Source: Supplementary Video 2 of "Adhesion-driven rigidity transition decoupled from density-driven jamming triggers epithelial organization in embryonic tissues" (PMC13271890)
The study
The authors alter two properties of the early zebrafish blastoderm, cell fraction (φ, the share of tissue occupied by cells rather than fluid) and relative surface tension at cell contacts (α, lower means stronger adhesion), and ask how each affects tissue mechanics and organization.

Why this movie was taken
It compares live deep-cell tissue in four α–φ combinations. Top left (pink): untreated wild type, 50% epiboly. Top right (green): 50% epiboly with opto-zGrad (light-induced degradation of α-catenin) plus ouabain (used to reduce interstitial fluid). Bottom left (blue): 50% epiboly with opto-RhoGEF (light-induced contractility) plus mannitol (used to increase interstitial fluid). Bottom right (orange): dome stage plus mannitol. Printed names are the authors' regime labels; "coupled" means α and φ are combined as in normal embryos. Magenta: α-catenin-citrine, marking membranes (also the opto-zGrad target); cyan: dextran-647 in interstitial fluid. 2D confocal sections every 10 s; clock 00:00 to 11:30, apparently min:s. Scale bar 50 µm.

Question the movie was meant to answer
How do cell–cell contacts behave over several minutes in each of the four conditions?

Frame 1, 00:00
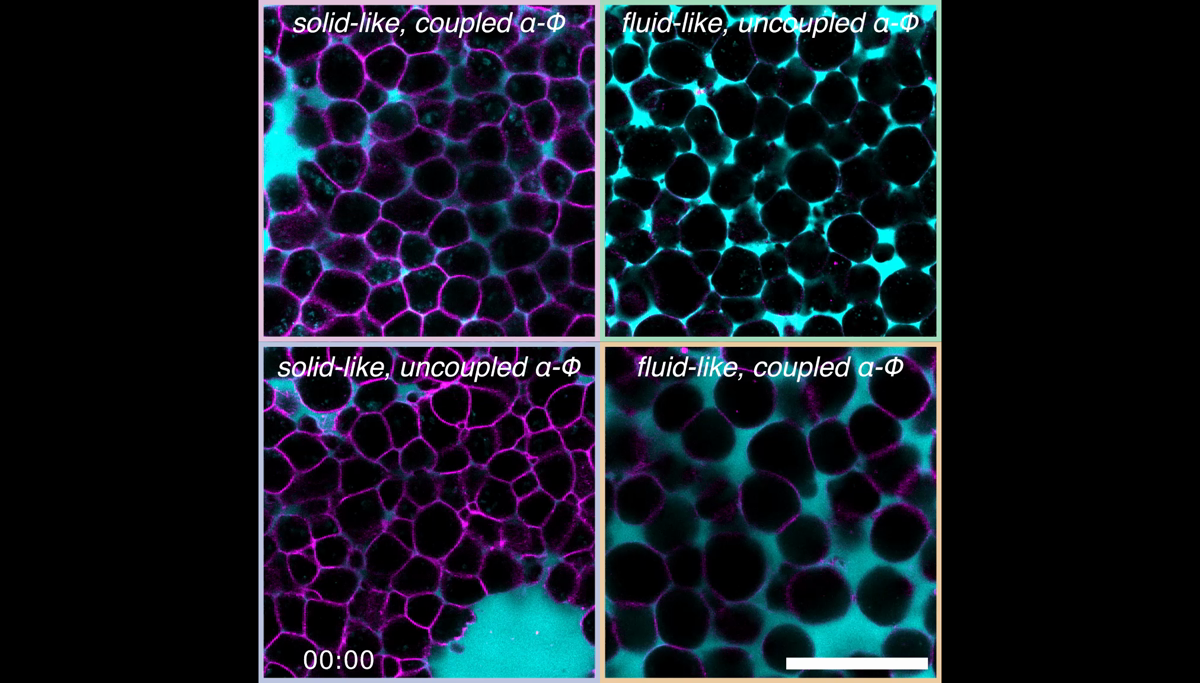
These are deep cells of the zebrafish blastoderm, a loose embryonic tissue bathed in interstitial fluid. Cadherins hold neighbouring cells together, and α-catenin links them to cortical actomyosin. Adhesion and lowered cortical tension at an interface let a contact spread, while tension at the fluid-facing surface rounds the cell up. Their balance is α, and φ sets how crowded the cells are. The experiment separates the two and asks which one determines whether contacts persist or turn over.

Wild-type cells are already broadly attached: they press into polygons, with α-catenin along most borders and fluid mainly at corners and in one larger pocket. Opto-RhoGEF plus mannitol cells are at least as compact despite the added fluid, which collects largely in a big lumen-like space beside the cell mass, as expected if strong contacts exclude it. Opto-zGrad plus ouabain cells keep rounded outlines although crowded; α-catenin is faint, consistent with its degradation, and fluid fills the corners and many of the gaps between them. Dome-stage cells are larger, probably because fewer divisions have occurred, and sit widely spaced in fluid, touching through short, flattened, α-catenin-bearing patches.

Shape suggests high α in both fluid-like tissues, but one frame cannot show contact lifetime.

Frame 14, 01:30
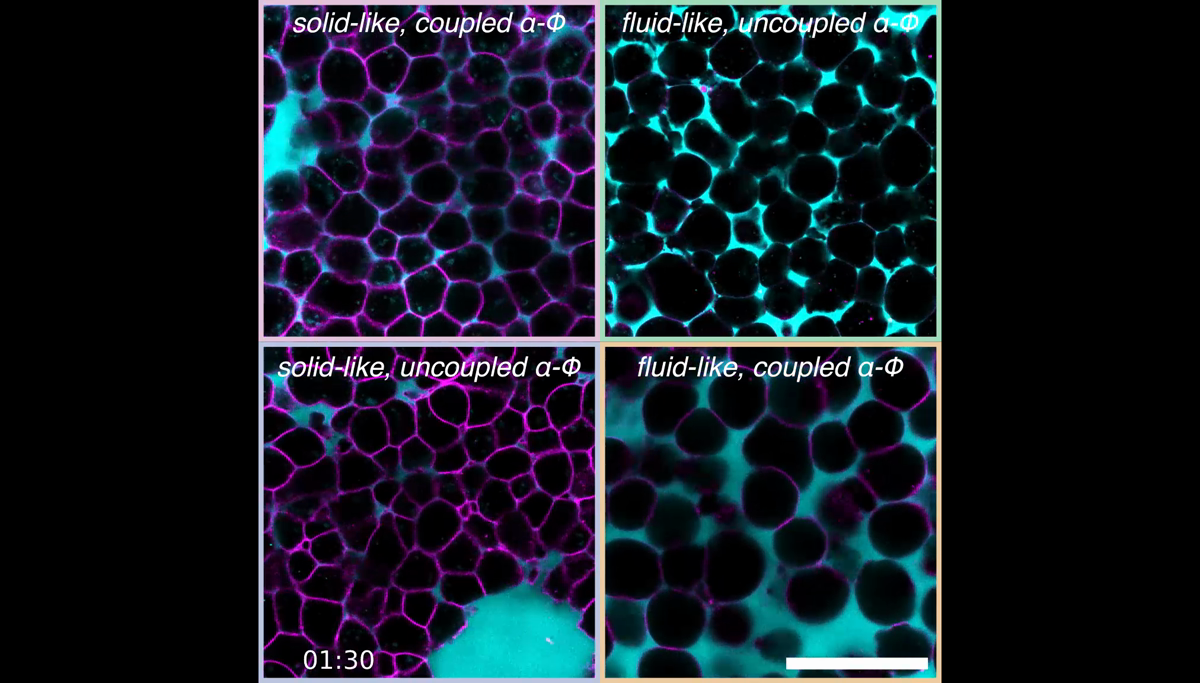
In the α-catenin-depleted tissue, cells are already changing how they touch within tens of seconds. A small round profile beside a fluid pocket near the tissue's lower edge swells into that pocket by 00:10, shrinks back by about 01:00 and refills it by 01:20, while one neighbour goes from nearly circular to flattened. A pocket between other cells nearby narrows by 00:30 and widens again by 01:30. Lobes on ragged profiles beside the small central cell appear and vanish between successive 10 s frames, as blebs would. Probably, with little α-catenin tying cadherins to actomyosin, contacts resist separation weakly, so small cortical forces can shift cells and move fluid between gaps. Some changes could instead be cells crossing the optical plane.

Wild-type cells wobble, but most polygons keep recognisable neighbours and α-catenin-lined borders. The opto-RhoGEF plus mannitol network also mostly persists while individual borders bend; small bumps on a lumen-facing cell grow and retract within about half a minute, suggesting blebbing at free cortex without detachment. Dome-stage cells drift and several blur or sharpen, suggesting movement in depth, yet several contact patches survive. Crowding alone therefore does not seem to hold contacts still, though 90 s is too short to judge their lifetimes.

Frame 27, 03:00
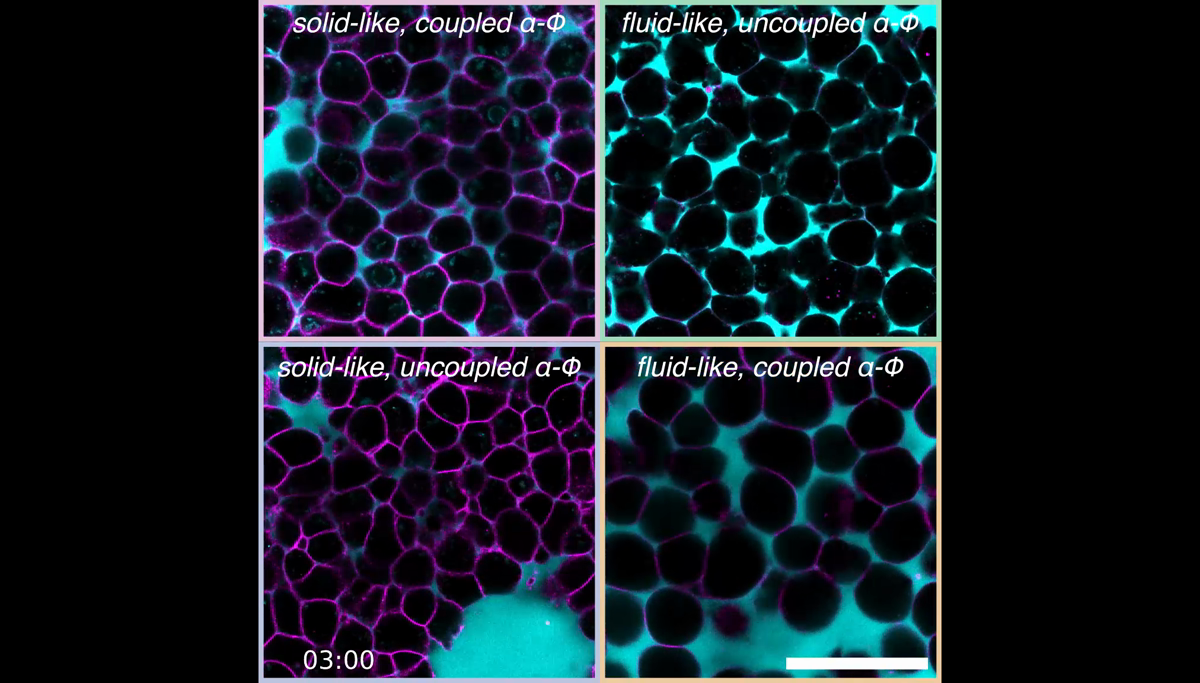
The α-catenin-depleted tissue keeps opening and closing gaps while its cells stay crowded. Around a small central cell, the thin fluid seam to its larger neighbour widens into a broad channel, mostly between 02:00 and 02:40, and a second pocket opens above this group. The fluid around the small cell grows by about half, yet the fluid share of the whole section hardly changes, which fits local redistribution between weakly held cells. Fluid could also have come from outside the plane, so exchange is only probable. The small cell buds a round bleb-like bump into the channel at about 02:40.

A cell lining the opto-RhoGEF plus mannitol lumen pushes round blebs into the fluid at 02:00–02:20 and loses them by about 02:50, while its borders with neighbours hold. In other work, raising RhoA activity in zebrafish blastula cells also caused high blebbing rates (PMC4328143). That tissue otherwise preserves many junctions, including a tight cluster of small cells; a large central cell gives way to hazy profiles, probably by moving in depth.

Wild-type cells mostly keep their polygonal neighbourhoods, though a lobed, then round cell comes into view in the large fluid pocket, probably from another depth. In the dome-stage tissue, new α-catenin-bearing contacts appear as cells come into focus, while older pairs stay attached: loose packing does not mean immediate detachment.

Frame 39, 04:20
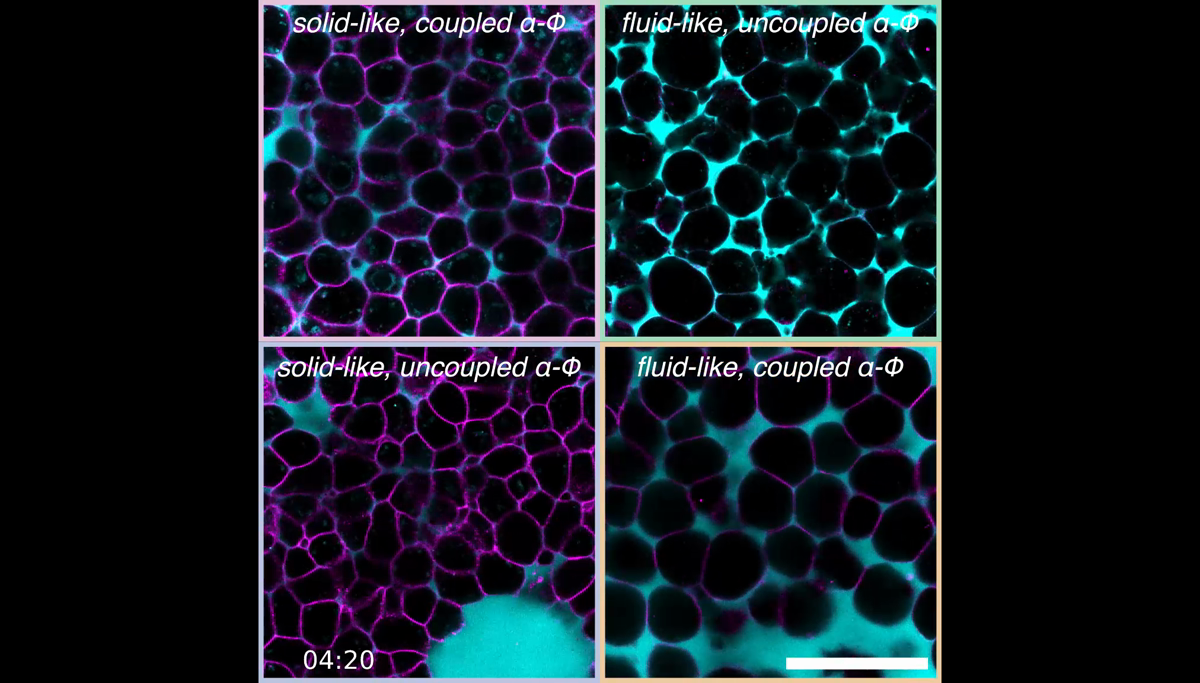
The α-catenin-depleted tissue now reverses one of its own openings. The small central cell loses its close apposition to its neighbours and, by about 03:50, is almost ringed by fluid, its outline ragged and changing from frame to frame. Within the next half minute the flanking cells close in, and the broad channel narrows again, while a different pocket opens among cells higher up. Gaps that open and shut within a minute or two suggest that these weakly coupled contacts offer little resistance to small forces or fluid movement. The small cell may also be leaving the plane, which would exaggerate the closure.

In the dome-stage tissue, the fluid gap beside a central cell narrows until that cell and two neighbours meet at a three-way junction with α-catenin along the borders. One partner sharpens from haze, so movement in depth probably contributes. An older pair below stays attached.

Wild-type and opto-RhoGEF plus mannitol cells mostly keep their neighbours. The large wild-type fluid pocket loses about half its area as the round cell inside it sharpens and fills the space. Next to it, a wild-type cell elongates and is pinched at its waist by 04:20, with α-catenin at the notch, which is probably a cytokinetic furrow forming while its neighbours stay attached.

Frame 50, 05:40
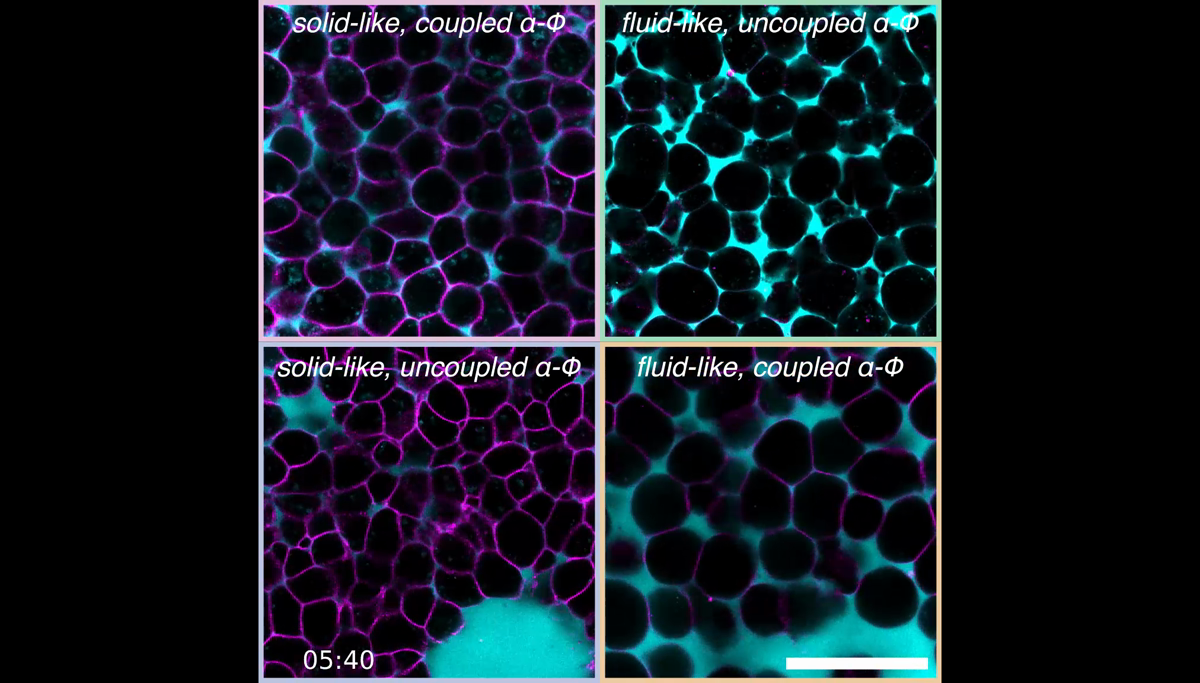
A wild-type cell now divides inside the packed tissue. Beside the shrinking fluid pocket its furrow closes between 04:20 and about 05:00, and α-catenin becomes intense where the two daughters meet and at the furrow tips, so junctional coupling is renewed there while outer neighbours stay in place. Nearby, another wild-type cell pushes bleb-like lobes between its neighbours at 04:30–05:00 and then rounds up again, its borders bending without opening.

Weak coupling in the α-catenin-depleted tissue lets cells change shape quickly and lets fluid move between them. Within about 20 s, a round cell flattens against a much larger neighbour that enlarges in the section, while the pocket on its other side stays open. From about 05:00 fluid widens below the small central cell into a broad pocket, undoing part of the recent closure. That cell stays visible throughout, so it did not simply leave the plane, as I suggested earlier. The large neighbour probably moved partly in depth.

Dome-stage cells keep the three-way junction for the whole 80 s, and the upper pair's border becomes more distinct as the hazy partner sharpens. Fluid opens above this group as a large cell fades from the plane. Adhesive contacts can thus outlast changes in surrounding space, even at low packing.

Opto-RhoGEF plus mannitol cells largely retain their α-catenin-lined network while a fluid cleft beside the lumen narrows by about a third.

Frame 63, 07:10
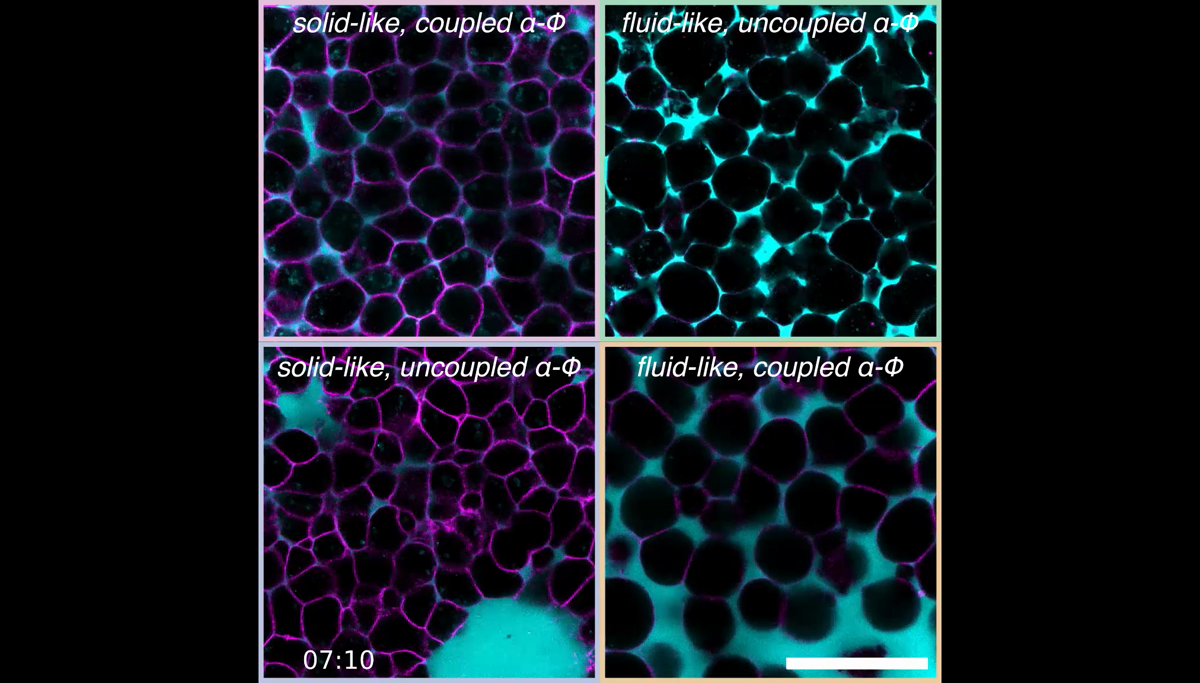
Low cell fraction now lets dome-stage contacts give way. The cell on one side of the three-way junction rounds up and sheds three neighbours in turn: fluid fills its borders from about 06:00 to 07:00. The upper pair, pressed together along an α-catenin-lined border since the first frame, also lose it as fluid enters between them by 07:10. Surface tension probably pulls rounding cells off weak contacts, and in zebrafish blastoderm mitotic rounding is known to lower adhesion (PMC8055543); whether this cell is in mitosis cannot be seen, and movement in depth could exaggerate the gaps. The loss is selective: the remaining border of the original junction holds with no fluid entering, the rounding cell keeps its neighbour on the far side, and the lower pair stays attached.

In the α-catenin-depleted tissue, flanking cells again crowd the small central cell, which turns hazy, so it may be leaving the plane, and the pocket beside it begins to close after about 06:30. Ragged small profiles nearby could be blebs or cell fragments.

Wild-type cells reshape slightly within largely unchanged neighbourhoods. In the opto-RhoGEF plus mannitol tissue, the large round cell near the lumen becomes indented on both sides from about 06:50, probably the start of cytokinesis, and its neighbours stay attached as it narrows.

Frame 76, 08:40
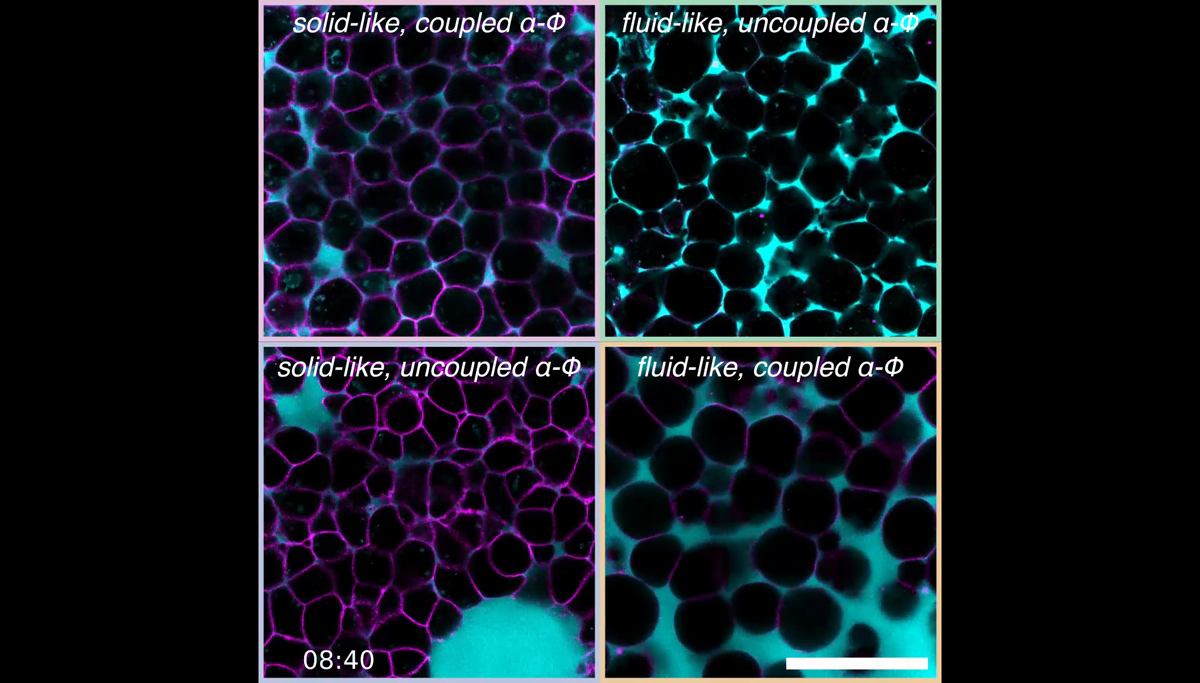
An opto-RhoGEF plus mannitol cell now completes what is almost certainly cytokinesis. The large round cell near the lumen, indented on both sides at 07:10, is pinched in two by about 07:50. One daughter becomes polygonal among its neighbours; the other rounds up and presses into an older lumen-lining cell, bending their α-catenin-lined border into a deep curve. The surrounding contacts hold, so a strongly adhesive tissue can accommodate division without opening gaps.

Dome-stage cells exchange visible partners rather than remake the lost contact. One of the separated upper cells meets a different neighbour that sharpens from haze, and α-catenin lines their border by about 08:10. Its former partner shrinks in the section as another cell rises beneath it and moves in beside the first cell by 08:40. Cadherins probably engage as surfaces meet, although some of these borders may already have existed at another depth. Fluid widens into a band beneath this group as cells there fade from the plane. The lower pair stays attached.

In the α-catenin-depleted tissue, another profile fills the small central cell's place by 07:20, and the lower central pocket reopens by 07:40 around knobby profiles that change shape within tens of seconds, then it becomes a compact pocket. Such speed fits blebbing, though loose fragments remain possible. The upper pocket shrinks as neighbours encroach.

Wild-type neighbourhoods mostly persist while corner spaces resize.

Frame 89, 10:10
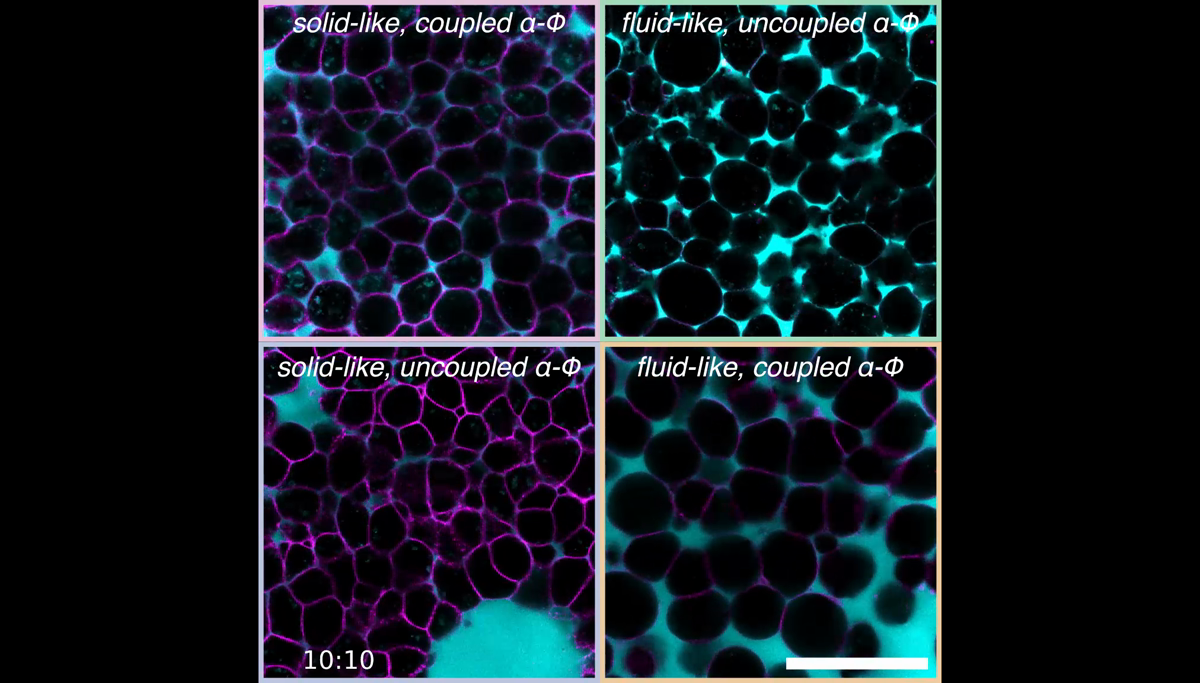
Dome-stage cells now gain visible contacts faster than they lose them, despite abundant fluid. The cell that rose into the group sharpens against the upper cell, so three cells sit in a row with α-catenin at both borders, while the former partner dwindles to a small profile behind another α-catenin-lined edge. Below the fluid band, a cell comes into focus by about 10:00 in what was a gap and abuts its neighbours along α-catenin-lined edges. Movement in depth probably reveals some contacts that already existed. The long-lived lower pair still holds, though one partner occupies less of the section.

In the α-catenin-depleted tissue, thin ragged profiles near the central pocket fade within about a minute, while a hazy profile inside it becomes a small cell that subdivides the fluid. Another ragged cluster gives way to a smoother pocket. Such brief protrusions fit blebs, perhaps from cortex poorly anchored at junctions.

The rounded opto-RhoGEF plus mannitol daughter stays pressed into the older lumen-lining cell along a strongly curved α-catenin border, so division has given it a broad contact with a cell that is not its sister. Wild-type neighbourhoods mostly persist, and one large wild-type cell becomes indented on two sides at about 10:00–10:10, probably beginning to divide.

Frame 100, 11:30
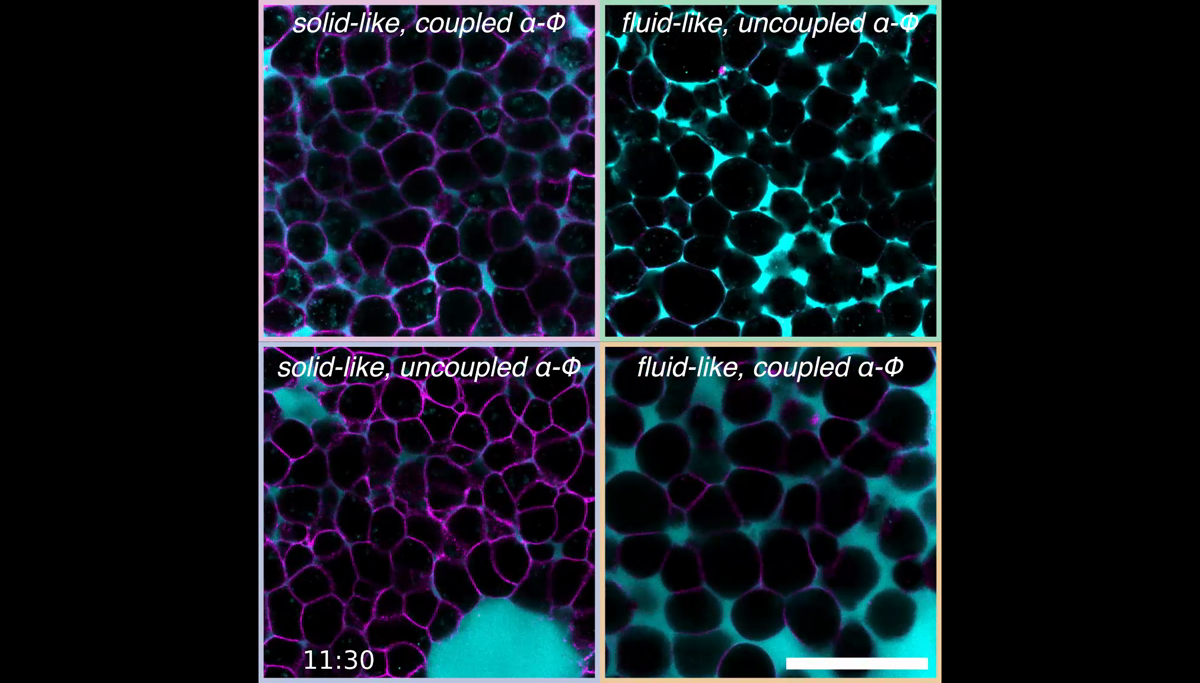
Wild-type cells divide without losing their place in the tissue as the recording ends. The large cell already indented at 10:10 is pinched into two rounded daughters by about 10:50, one briefly bulging into the corner fluid at 10:30 and α-catenin strong around the other. A second cell elongates and becomes deeply furrowed from 10:40 to 11:30. Both are most likely cytokinesis, and the surrounding α-catenin-lined borders mostly stay closed, so division reshapes strongly coupled tissue locally without general contact loss.

The α-catenin-depleted tissue is still reshaping its spaces. The small cell that subdivided the central pocket fades to haze by about 10:50, and the fluid joins up around it, so its occupancy of the gap lasted only a minute or two in this plane. Nearby, small knobby profiles keep changing shape.

One dome-stage cell of the row gives way to fluid and haze, probably by moving in depth, and its contact with the middle cell goes with it; the border on the middle cell's other side lasts until that partner also blurs near 11:30. The middle cell's border with the cell below it has held since 00:00, as has the lower pair. The fluid band narrows.

One opto-RhoGEF plus mannitol cell pushes a small bleb-like bump into the lumen from about 10:10 and loses it by 10:50, consistent with raised contractility.

Over the movie, contact persistence therefore follows adhesion state more closely than crowding, though single optical sections cannot measure contact lifetimes exactly.

